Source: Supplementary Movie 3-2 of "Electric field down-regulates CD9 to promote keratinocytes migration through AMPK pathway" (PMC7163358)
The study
The authors apply a direct electric field (EF) like that found at skin wounds to cultured keratinocytes, track single cells by time-lapse microscopy, and test the roles of the membrane protein CD9 and of AMPK signalling.

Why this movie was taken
It is the CD9-overexpression condition with the field on. HaCaT cells (human keratinocyte line) were infected with an adenovirus carrying CD9-GFP (Ad-CD9), plated on a slide and filmed under an EF of 200 mV/mm. Companion movies show Ad-CD9 cells without EF, and empty-vector cells with and without EF. Single greyscale panel, apparently phase contrast; no fluorescence is shown, so CD9-GFP is not visible. The paper states 5 min between images and 3 h of filming, but the file has 25 frames, so the exact frame interval is unsure. No clock, scale bar or field-direction mark is visible in the frames supplied.

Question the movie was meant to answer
How do keratinocytes with extra CD9 move in an electric field, in speed, distance and direction?

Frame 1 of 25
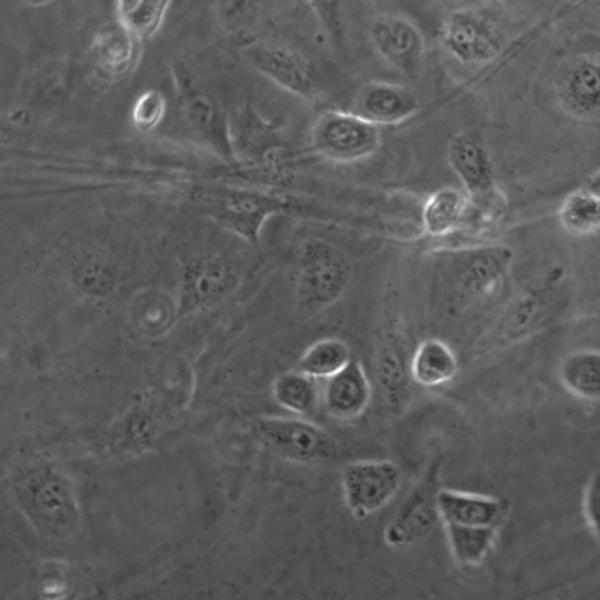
These HaCaT keratinocytes sit on a slide as single cells and small clusters, so most have free edge on which to build a lamellipodium. A keratinocyte crawls by polymerising actin at its front, gripping the substrate through integrins and releasing its rear. At a skin wound, the broken epithelium sets up an electric field. In other work the response depends on the system: single human keratinocytes moved toward the cathode at 200 mV/mm (PMC10349865), whereas HaCaT sheets moved toward the anode, and extra CD9 weakened that response (PMC10365154). CD9, a tetraspanin, complexes with integrins in keratinocytes, and its overexpression slowed HaCaT scratch closure (PMC3797697). The experiment asks how extra CD9 changes speed, distance and direction at 200 mV/mm.

The population starts out uneven in adhesion. Many cells are thinly spread, with nucleoli and granular cytoplasm visible around the nucleus, while others are compact and thicker, with bright phase halos, including a tight trio and a wedge-shaped pair still joined at their contact. A few round, refractile cells are weakly attached, dividing or dying. Some cells are elongated or drawn to points, but their long axes share no obvious direction. Long strands crossing the field may be stretched cell processes or marks on the substrate. CD9-GFP is not shown, so expression in individual cells is unknown, and one frame cannot reveal migration.

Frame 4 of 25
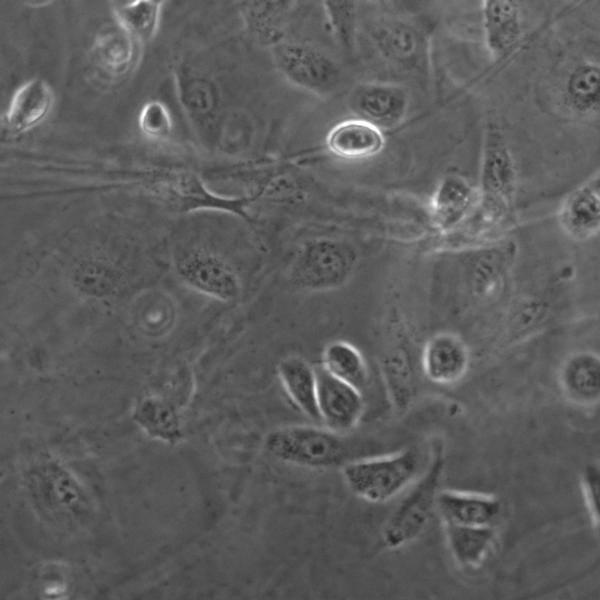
Adhesion turnover is reshaping cells faster than it carries most of them away. In the upper pair, the lower cell pulls in over successive frames and ends as a refractile oval, while its partner stays spread. It has lost substrate grip, through mitotic rounding or detachment; no metaphase plate is visible to decide. The star-shaped cell narrows between deeply concave edges and trails a thin tail, as expected when myosin contraction outpaces release of anchored points. The trio's cells elongate and slide around one another without separating, so their junctions are probably remodelling.

Several cells, including the spread cell below the trio and some near the upper edge, have shifted modestly toward the same side, while the wedge-shaped pair barely moves. This hints at directional bias, but cannot be assigned to cathode or anode, or to CD9, without a field mark and controls. The long strands mostly hold position as cells move, making substrate marks or deposited material more likely than active processes.

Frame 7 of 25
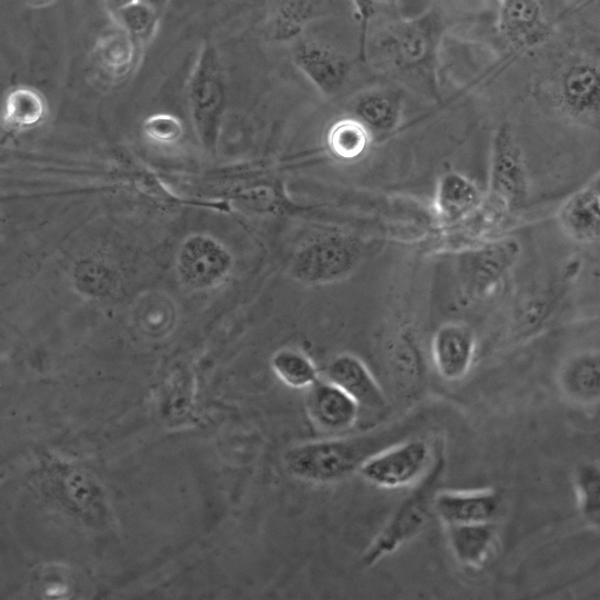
A directional bias is becoming clearer, though it is not universal. The spread cell below the trio, its angular neighbour and several cells near the upper edge keep advancing toward the same side as before, while the wedge-shaped pair and the strands stay put, so stage drift cannot explain it. The spindle cell beside the angular one draws out a narrow tail pointing the opposite way, probably a rear still gripping the substrate. However, the cell next to the star-shaped one moves against the trend, its far edge turning concave with a thin trailing process. Whether the trend reflects the field, CD9 or both still needs the controls.

In the trio, one cell shortens and pulls away until only a narrow bridge joins it, while the other two keep their broad contact; contraction there now outpaces junctional hold. The oval cell of the upper pair became fully round early and has stayed in place without cleaving, so mitosis and detachment both remain possible. Another cell near the edge also rounds up.

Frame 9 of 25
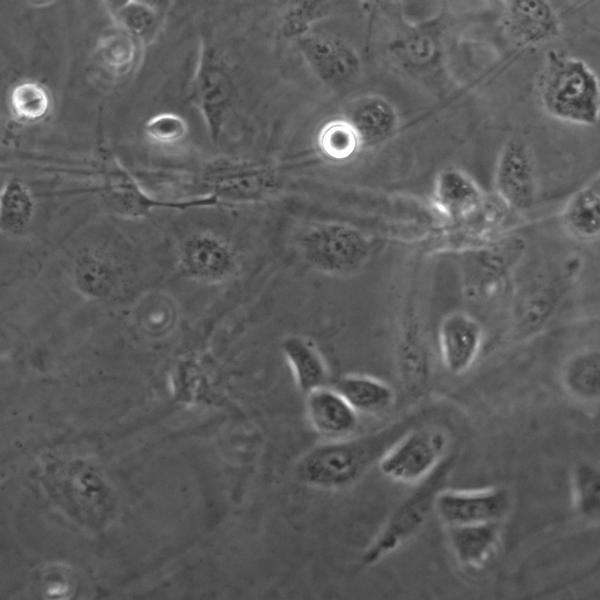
Directional bias persists, with cells showing front-rear organisation. The spread cell below the trio and its angular neighbour again advance toward the shared side, the angular cell pulling in its rear corner. The granular spread cell above the trio follows, as does a cell entering from the opposite edge, while the wedge-shaped pair and strands stay in place. The star-shaped cell and its neighbour, however, keep moving the other way, so a common field is not overriding every cell's own polarity, possibly because variable CD9 levels or substrate cues differ locally.

The trio does not break apart. The cell held by a narrow bridge elongates with a ruffled free end, then swings back against its partner; another rounds briefly and re-extends along the shared direction. The earlier retraction was therefore reversible, and the contact now acts like a pivot.

A round cell near the edge shows a dark bar across it, possibly a metaphase plate. The other round cell remains undivided while its former partner spreads.

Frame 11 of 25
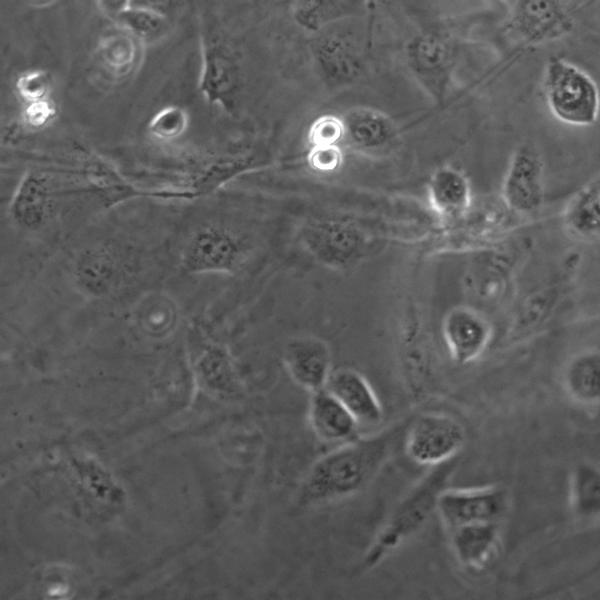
Two keratinocytes cleave while their neighbours keep migrating. The round cell from the upper pair pinches into two lobes, each with a dark bar that is probably separating chromatin, then into two refractile daughters still touching. Its earlier rounding was therefore mitotic, not simple detachment, and about six frame intervals separate its first refractile oval from this split (about 30 min if frames are 5 min apart). The round cell near the edge, with the suspected metaphase plate, lengthens across that bar and also cleaves; its daughters look irregular, probably from cortical blebbing. The daughters have not yet respread, and cleavage alone does not show that the final bridges have been cut.

Both division axes lie roughly across the shared migration direction. In other epithelial cells, fields can orient division, but two events and an unmarked field support no conclusion here.

The directional bias continues: the angular cell draws in its pointed ends and advances as a compact oval, and the granular cell above the trio and the cell from the opposite edge also move on. Within the trio, the pivoting cell flattens and one partner swings round, keeping a broad contact.

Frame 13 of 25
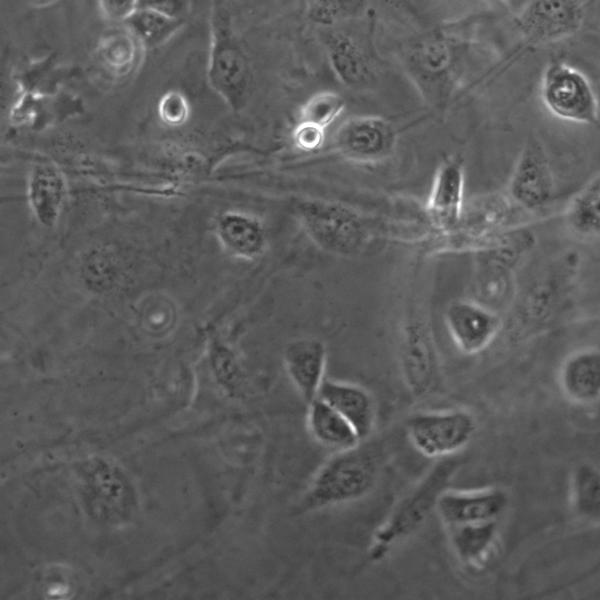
The new daughter cells are regaining substrate grip, each at its own pace. The pair near the edge spreads first, sending out dark, ragged protrusions, which supports successful division rather than death. In the central pair, one sister flattens and loses its bright halo while the other stays round against it. Respreading probably reflects relaxing cortical tension and renewed integrin adhesion.

Meanwhile a compact cell between the two pairs withdraws its pointed side and becomes rounder, either entering mitosis or just losing adhesion. A cell lodged in the tangle where the strands converge, ahead of the trio, contracts into a narrow column but stays there.

The directional bias persists: the granular cell above the trio moves away from the edge daughters while contracting into a thicker body, and the cell that entered from the edge beside those daughters advances the same way along the strands, still broad. The wedge-shaped pair stays put, and the central daughters shift slightly against the trend. In the trio, the pivoting cell broadens along its partner, while the third tapers to a narrow contact without separating.

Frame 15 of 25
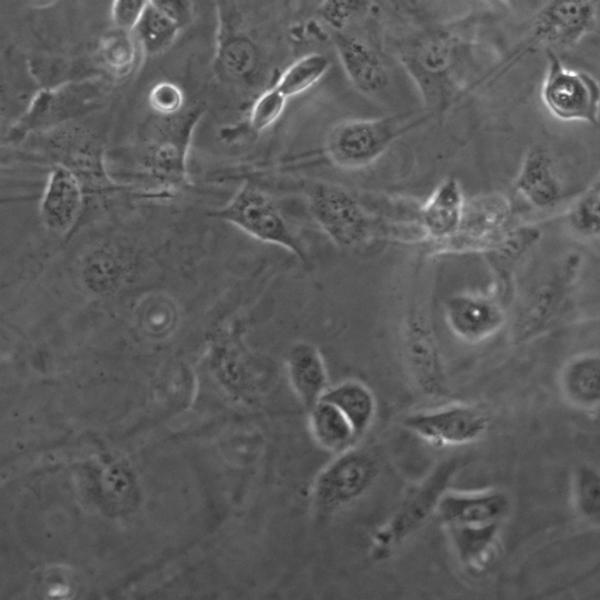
The central daughters move from cleavage to tug-of-war. The round sister loses its halo and regains grip, sending a dark, ragged protrusion away from its sibling, and both draw out into spindles pulling in opposite directions. A bright pinch still joins them, probably the midbody bridge awaiting abscission. Their common axis, almost square across the shared direction at cleavage, has swung round to roughly 45° from it, so the sisters no longer separate along the division axis; the pair as a whole still drifts against and across the trend. Respreading traction could turn the pair, and a field effect on the axis cannot be excluded. The edge daughters are now much flatter. The compact cell between the pairs becomes fully round, favouring mitotic entry, though no plate is visible.

The granular cell above the trio reverses its contraction, flattening into a long pointed body as it advances; the angular cell also re-elongates and shifts the same way. These cells progress through contraction and extension. The bias remains incomplete: a thin cell beside the strands pulls in a broad concave margin and moves the opposite way. The trio stays joined, its cells slightly rounder.

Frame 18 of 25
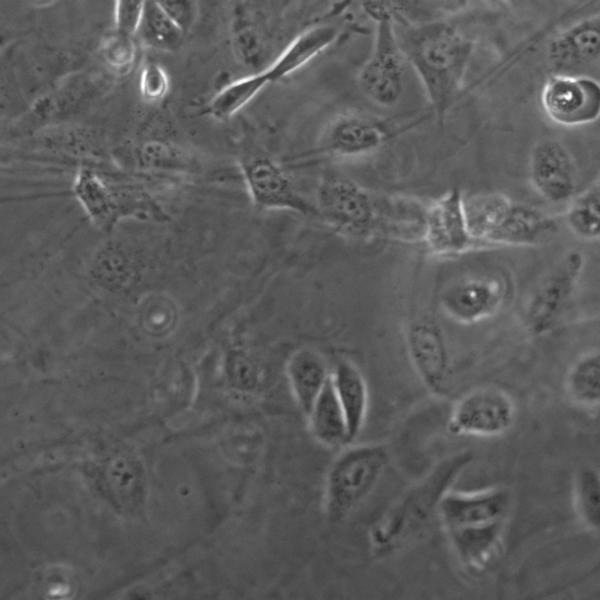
The migrating cells are cycling through contraction and protrusion again. The angular cell quickly gives up its spindle shape, releases its pointed rear, and advances as a compact oval, its second such cycle. The cell that earlier entered from the edge and now lies among the strands narrows to a compact column, then puts out a broad, ragged lamella on its shared-direction side while its rear stays taut and concave, so its front is forming before its rear lets go. The spread cell below the trio barely advances in this interval. The granular cell turns mainly across the shared direction and moves up onto the strands, so its heading is now set by something other than a simple bias, possibly substrate cues or its neighbours.

The central sisters stretch into long spindles, but a thin neck still joins them, so abscission is not evident. The lower one withdraws a forked protrusion, then extends elsewhere, still against the trend.

In the trio, the cells elongate side by side and their bright contact lengthens. The small round cell narrows to a teardrop without a plate, weakening the mitotic reading; a pointed cell near the leading edge of the field of view rounds up, its cause unclear.

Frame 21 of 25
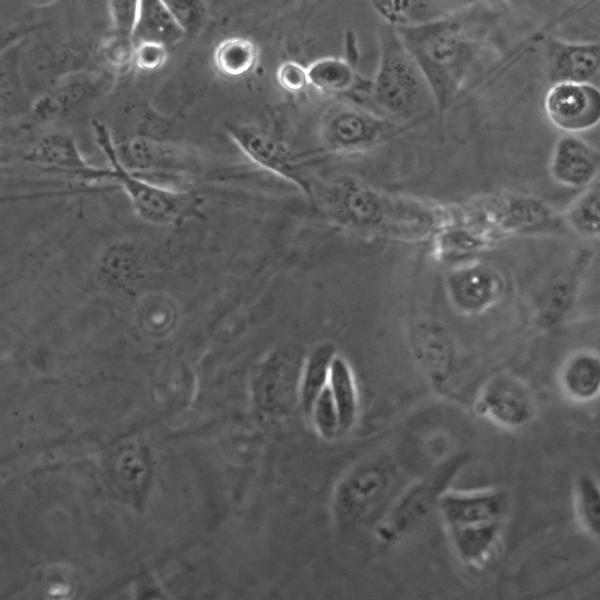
The central sisters stay tethered as their neck thins out. The lower one collapses into a refractile body while its sibling retracts into a forked shape, and a thin dark thread, about two-thirds of a cell length, at first spans the gap between them. The lower sister then recoils in the shared direction and ends small and round against that sibling. The thread is probably the stretched intercellular bridge and may have pulled it back, although a retraction fibre could look alike. In other epithelial cells, sisters moving back together relax the bridge shortly before abscission (PMC9730121); scission itself is not resolved here.

Directional migration continues. The cell among the strands carries its nucleus forward behind a ragged front. It also grows a long process from its rear, reaching with a ragged tip beyond where its body had been, so this tail is not just old adhesion left behind. The tail looks branched only because it crosses the trailing process of a flat cell moving the opposite way, probably the former star-shaped cell. The angular cell advances, and a flat cell reaches the trio. The trio narrows into a tighter bundle with its junctions intact, while the wedge-shaped pair stays put.

A spread cell beside the sisters rounds up rapidly, probably entering mitosis or losing adhesion. The small round cell shifts to a teardrop and back without dividing, so unstable adhesion now looks more likely than mitosis.

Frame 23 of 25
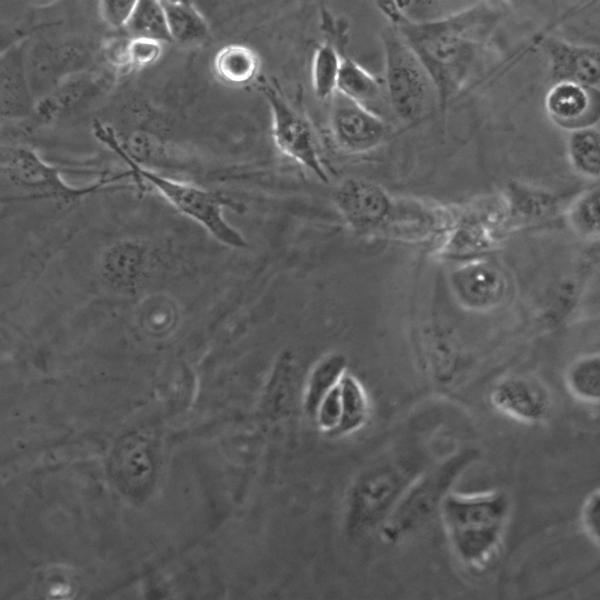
The leading cells are choosing between fronts, showing that a directional bias still leaves room for local competition within a lamellipodium. The cell among the strands splits its ragged front into two arms; the one angled away from the strands grows into a long, blunt process while the other stays short. Its nucleus follows, and the tail tightens into a thin, nearly straight line whose tip does not move, as expected if contraction loads rear adhesions that have not released. Its spindle-shaped neighbour, the granular cell that started above the trio and has since crossed the strands, first draws in, then re-elongates on a steeper axis, with fine filaments at its ends that are probably retraction fibres. The flat cell behind the strands, probably the former star-shaped cell, moves the opposite way and draws out a thin trailing process; the thin cell beside the strands is now almost still.

The recoiled sister regains grip: its halo fades and it becomes a spindle, while its sibling flattens along an adjacent spread cell. Its collapse was therefore reversible, though abscission remains unproven.

The trio's bundle shortens as its cells round up without separating. The spread cell below it and the compact oval beyond it edge onward in the shared direction; the wedge-shaped pair remains in place.

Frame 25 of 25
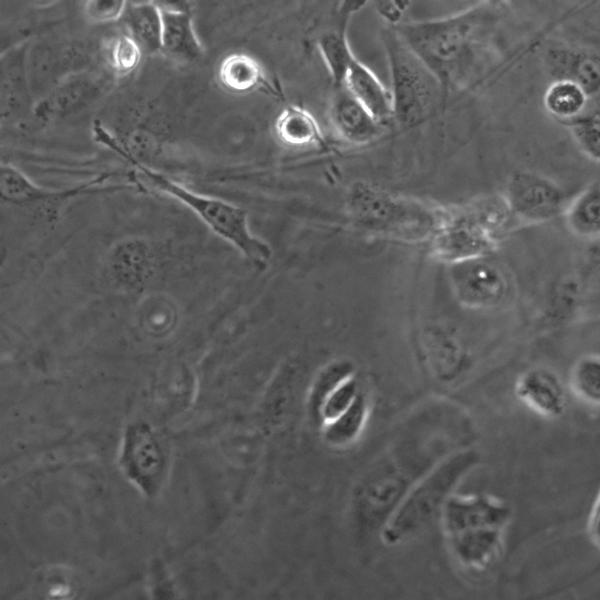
The competition inside the split front is settled. The cell among the strands draws its shorter arm back into the body while the longer arm extends and widens into a ragged, blunt front; its nucleus follows, but the tail tip stays anchored. Protrusion therefore outpaces rear release, and the cell stretches as it advances.

Its spindle-shaped neighbour rounds up in place, first swelling to an oval, then becoming fully refractile. Thin fibres remain along its former long axis, supporting the earlier reading of retraction fibres. Mitotic entry is plausible, but the movie ends without a visible plate or division, so simple contraction or adhesion loss remains possible. The cell that rounded beside the sisters is also still round and undivided.

The compact oval beyond the trio again moves in the shared direction, while the flat cell behind the strands, probably the former star-shaped cell, reaches the opposite edge of the field with a long trailing process; the wedge-shaped pair stays put. The trio's contacts swing round without separating. The movie thus ends with biased but mixed migration, and the companion controls must separate field from CD9 effects.

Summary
HaCaT keratinocytes crawl by building an actin-driven front, gripping through integrins, contracting and releasing the rear. An electric field can bias where the front forms; extra CD9 may alter adhesion turnover. The companion files mostly have 37 frames, matching 3 h at 5 min, so this 25-frame file probably covers about 2 h. Cells began unevenly attached, with no common orientation (frame 1). A shared direction emerged by frames 4–9 and persisted, although some cells opposed it. The angular cell repeatedly contracted, elongated and advanced, covering roughly three of its own lengths by frame 25. The cell that entered by frame 9 and ran along the strands went about as far in two-thirds of the time, its nucleus following a ragged front while its tail tip stayed fixed (frames 21–25). The spread cell below the trio moved about one length. The granular cell above the trio travelled mostly across the shared direction, crossed the strands and rounded up. The star-shaped cell apparently went to the opposite edge. The wedge-shaped pair stayed put, and the trio rearranged its contacts with little net travel. Two rounded cells cleaved at frames 10–11; their daughters began respreading by frame 13.

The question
This movie answers partly. About four in five of the trackable moving points went toward one side (77% in frames 1–13, 85% in frames 13–25), and the stationary wedge-shaped pair and strands rule out stage drift as the cause. The vector movie with the field on shows a similar bias to the same side (80–84%), while vector cells without field show none (45–55%). Ad-CD9 cells without field also move readily but show no bias to that side, though few could be tracked. This supports the field as the source of the bias and shows that extra CD9 did not abolish it, with only one field of view per condition and field polarity assumed equal. In HaCaT sheets, extra CD9 likewise weakened directionality without erasing it (PMC10365154). Distance varied from almost none to about three cell lengths. Absolute speed, and whether CD9 slowed cells, cannot be stated without a scale bar and a sure frame interval. Cathode or anode cannot be named because the field is unmarked, and CD9-GFP is not shown.

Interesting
First, the two cohesive groups travelled less than many single cells. The trio pivoted and swapped contacts without separating (frames 1–25), so junctions may absorb opposing traction. I am moderately sure of the pattern, less of the cause, since some single cells also stayed put. Tracking singles and clusters, with and without E-cadherin blockade, would test it.

Second, the central sisters pulled apart and then one recoiled toward the other (frames 13–21), with a thin thread still joining them at frame 19. A persistent bridge could keep sisters mechanically coupled while each builds its own front. In other cells, sisters moving back together relax the bridge before abscission (PMC9730121). The thread and recoil are visible; that the thread is the midbody bridge and does the pulling is a guess. Labelled tubulin and membrane, with laser cutting of the bridge, would settle it.

Third, the cell among the strands grew its tail as a new rear process (frames 19–21), then stretched forward with the tip fixed (frames 21–25). A second, rearward protrusion may have become an anchor that limits its speed, and excess CD9 could strengthen such adhesions. The growth and anchoring are clear; the CD9 link is speculative. Imaging paxillin with CD9-GFP in Ad-CD9 cells, beside vector controls, would measure rear adhesion lifetime.

